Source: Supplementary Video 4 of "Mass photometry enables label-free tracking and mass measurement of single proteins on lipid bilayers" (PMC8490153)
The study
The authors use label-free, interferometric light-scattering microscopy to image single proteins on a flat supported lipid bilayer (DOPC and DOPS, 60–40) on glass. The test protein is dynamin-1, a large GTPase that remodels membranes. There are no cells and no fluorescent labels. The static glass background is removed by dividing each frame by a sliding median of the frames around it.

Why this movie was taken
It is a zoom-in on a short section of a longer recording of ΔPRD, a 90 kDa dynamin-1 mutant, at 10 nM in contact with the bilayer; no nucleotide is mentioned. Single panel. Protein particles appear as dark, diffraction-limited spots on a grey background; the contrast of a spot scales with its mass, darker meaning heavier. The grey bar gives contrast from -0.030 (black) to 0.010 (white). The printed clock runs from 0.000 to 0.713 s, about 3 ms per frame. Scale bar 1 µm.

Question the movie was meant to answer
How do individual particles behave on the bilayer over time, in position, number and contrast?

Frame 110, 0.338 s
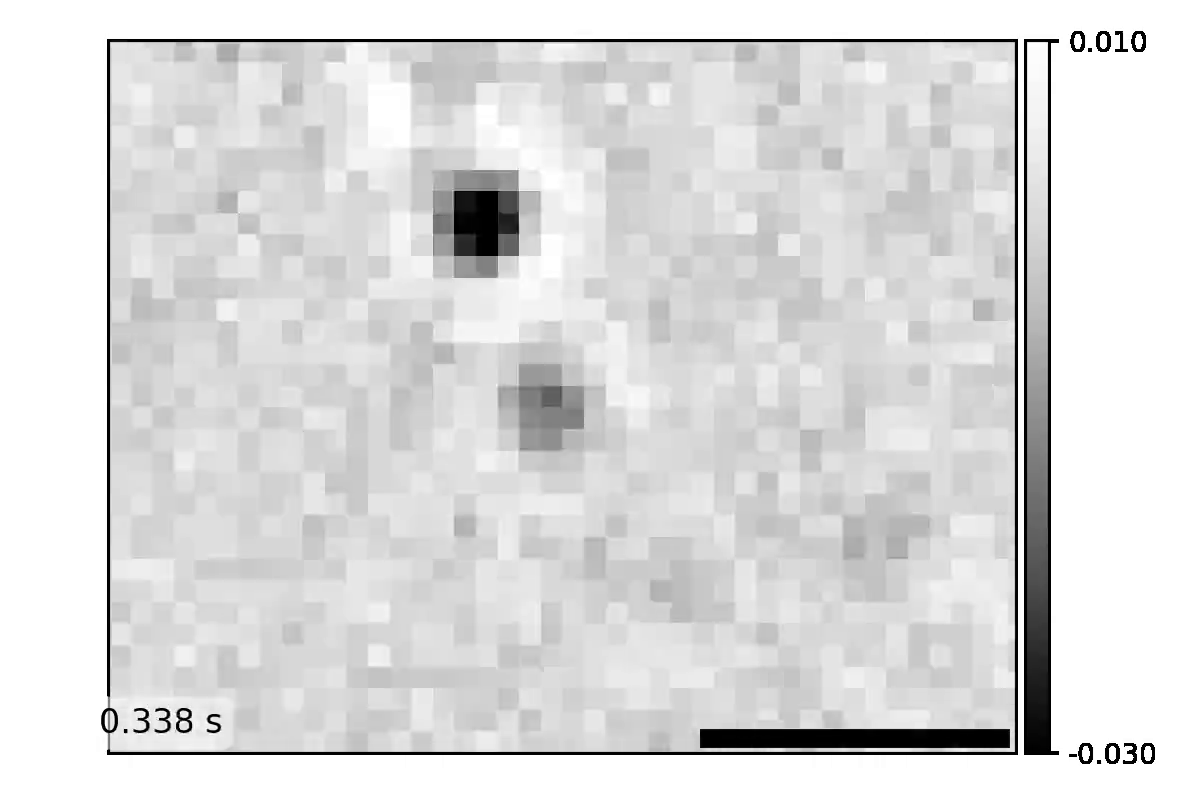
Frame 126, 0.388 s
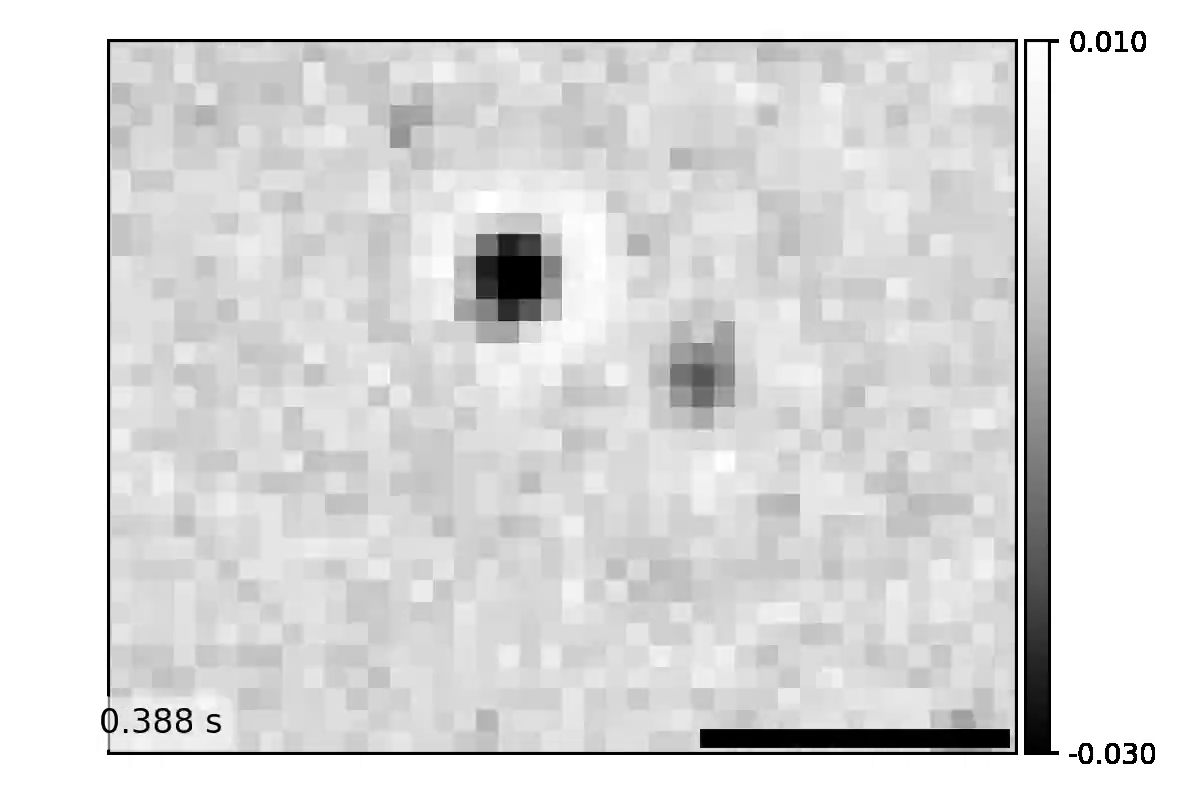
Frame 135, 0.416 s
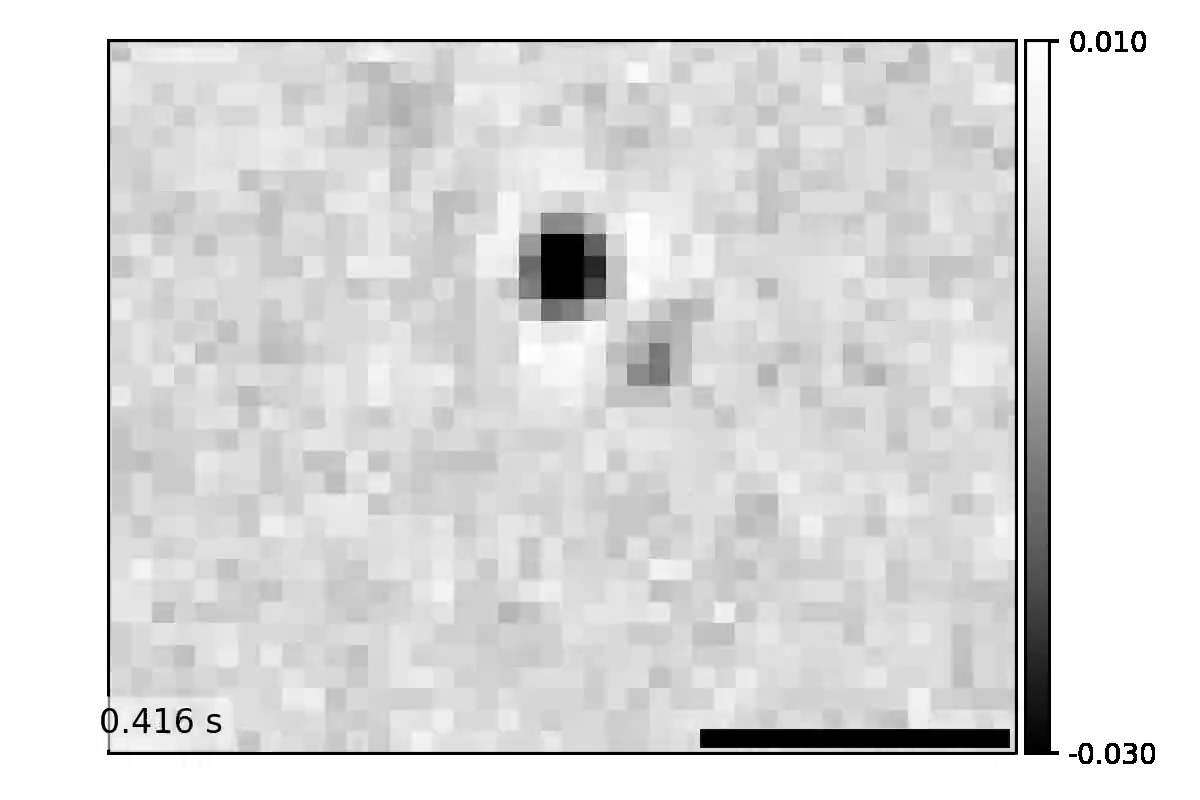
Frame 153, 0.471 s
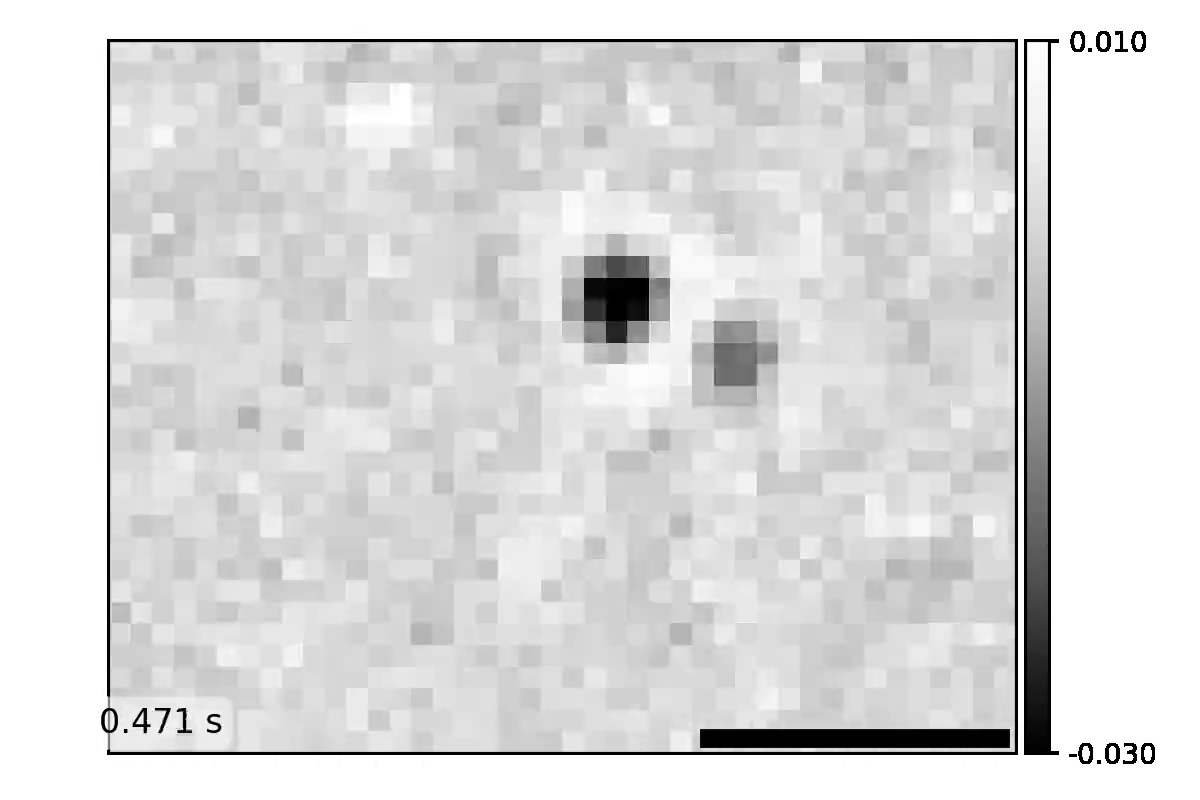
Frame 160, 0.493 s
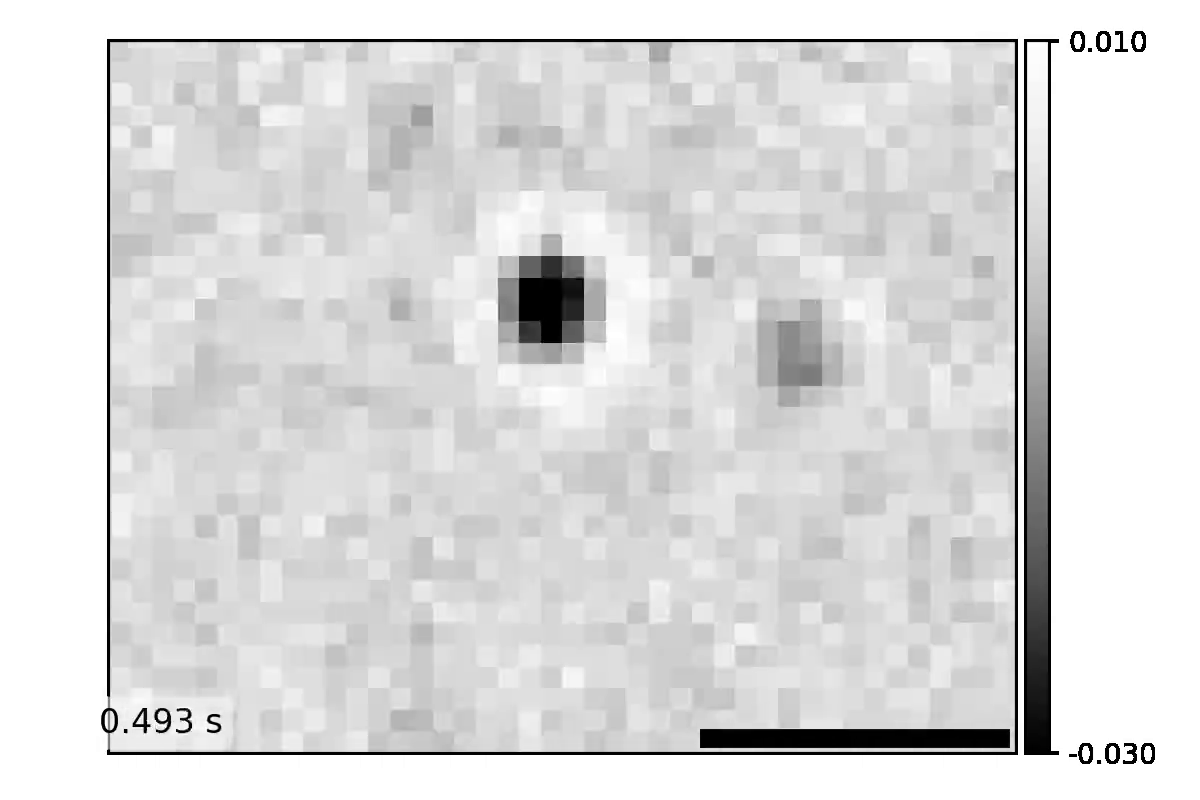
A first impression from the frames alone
Two ΔPRD particles merge into one stable oligomer whose contrast matches their sum. Seen: two resolved particles (two spots at frame 99) close to about 0.17 µm by frame 105 and are one compact, much darker spot from frame 106. The spot stays single to frame 231, about 385 ms. The notes' fits give depths of about 0.023 and 0.030 before and about 0.053 after, so no mass seems to be lost. Inference: two whole assemblies join, probably through stalk interfaces, rather than exchanging single subunits. Growth by coalescence of membrane-bound oligomers would differ from growth only by adding units from solution, and it happens here on a flat bilayer with no nucleotide mentioned. The light particles never join anything visibly, so assembly competence might depend on partner size, but one merger cannot show this.

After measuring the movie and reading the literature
Two dynamin clusters join into one
In one event, two separate dynamin clusters drifting on a flat membrane meet and stay together as one cluster whose signal matches their sum to within about 6%, an event the authors themselves published as their example of association.

Dynamin builds larger assemblies on membranes, and the question is whether two membrane-bound oligomers can join whole. In this movie one pair does: 1 event, no second one scored in 3 other movies, of which two are sampled too sparsely to show one.

What limits the claim comes first. The clip is display-clipped, so the merged contrast comes from a fit that treats black pixels as bounds. No mutant, nucleotide or full-recording test could be run, so the interface, reversibility and frequency are untested. The match to the sum is good but not exact: sub-period medians vary by about 6% either way, and the last 56 frames exceed the sum by 0.0018, more than the statistical error yet well below one dimer. Frame 134 is dimmer and elongated, probably because the spot moved during exposure. Diffusion does not order by mass in these short tracks.

What is seen: two tracks 0.35-0.92 um apart over frames 30-99 close to 172 nm at frame 105, then form a single darker spot. Partners of 0.0232 and 0.0177 (sum 0.0409) give 0.0417, and 120 of 125 frames lie within 0.006 of the sum. Clipping and injection controls recover known values within 2%. The spot looks like coincident pairs (77 against 76 nm), with 124 of 126 frames below 130 nm. Simulated unbound pairs never stay within 200 nm for 126 frames. A WT movie shows the reverse: one spot of 0.051 becomes two summing to 0.050 and later 0.054, with a short, mostly elongated re-overlap that comes apart.

What is inferred: binding of whole oligomers, most likely hexamer plus tetramer, on a calibration from another instrument. Stalk contacts, a growth law and size-dependent competence are not supported. Light particles were within 400 nm in only 7 detections and never resolved closer than about 349 nm.

The core event is not new. The legend names it as the association event of Fig. 2f, which circles the two particles before and the one after, and the text puts such events below 0.1% of trajectories, so it was selected for display. The DeltaPRD supplementary figures I opened contain no mass trace of it. Its partners appear larger than dimers, which sits beside, and does not overturn, the Discussion's suggestion of dimer addition. The nearest other paper opened follows MinD mass steps along trajectories. The finding is real, correctly seen, and already in the source paper.

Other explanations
1) Lasting optical overlap of unbound particles: about 1%. Against: chance survival and compactness. Video 3 gives a comparison: in its short re-overlap, frames 155-160 fit 115-184 nm (154 fits 69) and the pair separates by 161. Caution: that movie's bound spot itself fits 131 and 151 nm in frames 139 and 141, just before splitting, so single-frame elongation is not decisive.
2) B leaves while A gains a similar mass from solution in the same few frames: about 1%. Against: needs coincidence; tracks converge to 172 nm.
3) Merger plus later gain of mass: about 4%. For: the late value is significantly above the sum. Against: the excess of 0.0018 is well below one dimer (about 0.008 on the paper's slope).
4) Two particles held on one membrane defect: about 2%. Against: the merged spot moves across the field, D about 0.2-0.3 um2/s.
5) Clipping artefact producing the match: about 1%. Against: artificially clipped A returns 0.0230 for 0.0232 and injected 0.0409 returns 0.0403.

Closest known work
Nearest opened: PMC8490153, the source, which publishes this very event as association. Left as new: only a rough additivity and compactness measurement from a display-clipped movie. PMC8490154 (opened by passages; MinD/MinE mass-sensitive tracking): time-resolved mass steps from subunit attachment and detachment on a bilayer, with lateral interactions as well as recruitment from solution; different protein, and no resolved two-spot merger in the passages read. Abstract openings only: PMC9457685 (perfringolysin O, dimer-nucleated growth) and PMC5780043 (dynamin-amphiphysin helices cluster, larger scale).

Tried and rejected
Linear reading of grey values (bar nonlinear). A crashed separation control, rerun. A wrong 33-cell grid for Video 3, replaced by 39 cells. Video 3's first two-spot fit mislinked frames 148 and 150; redone with tracking, so the sum is now given per period. My first explanation of the contrast dip at frame 134 as overlap with a light particle: rejected, because that particle is resolved 471 nm away. Blocks with lower contrast later on (frames 132-181) remain unexplained; a light neighbour is often near but causation was not tested. Diffusion as support: it goes against the simple expectation, since at 4 frames D is 0.32 (A), 0.18 (lighter B) and 0.28 (merged), and all lie below the paper's DeltaPRD means. Reversible rebinding in Video 3: not claimed.

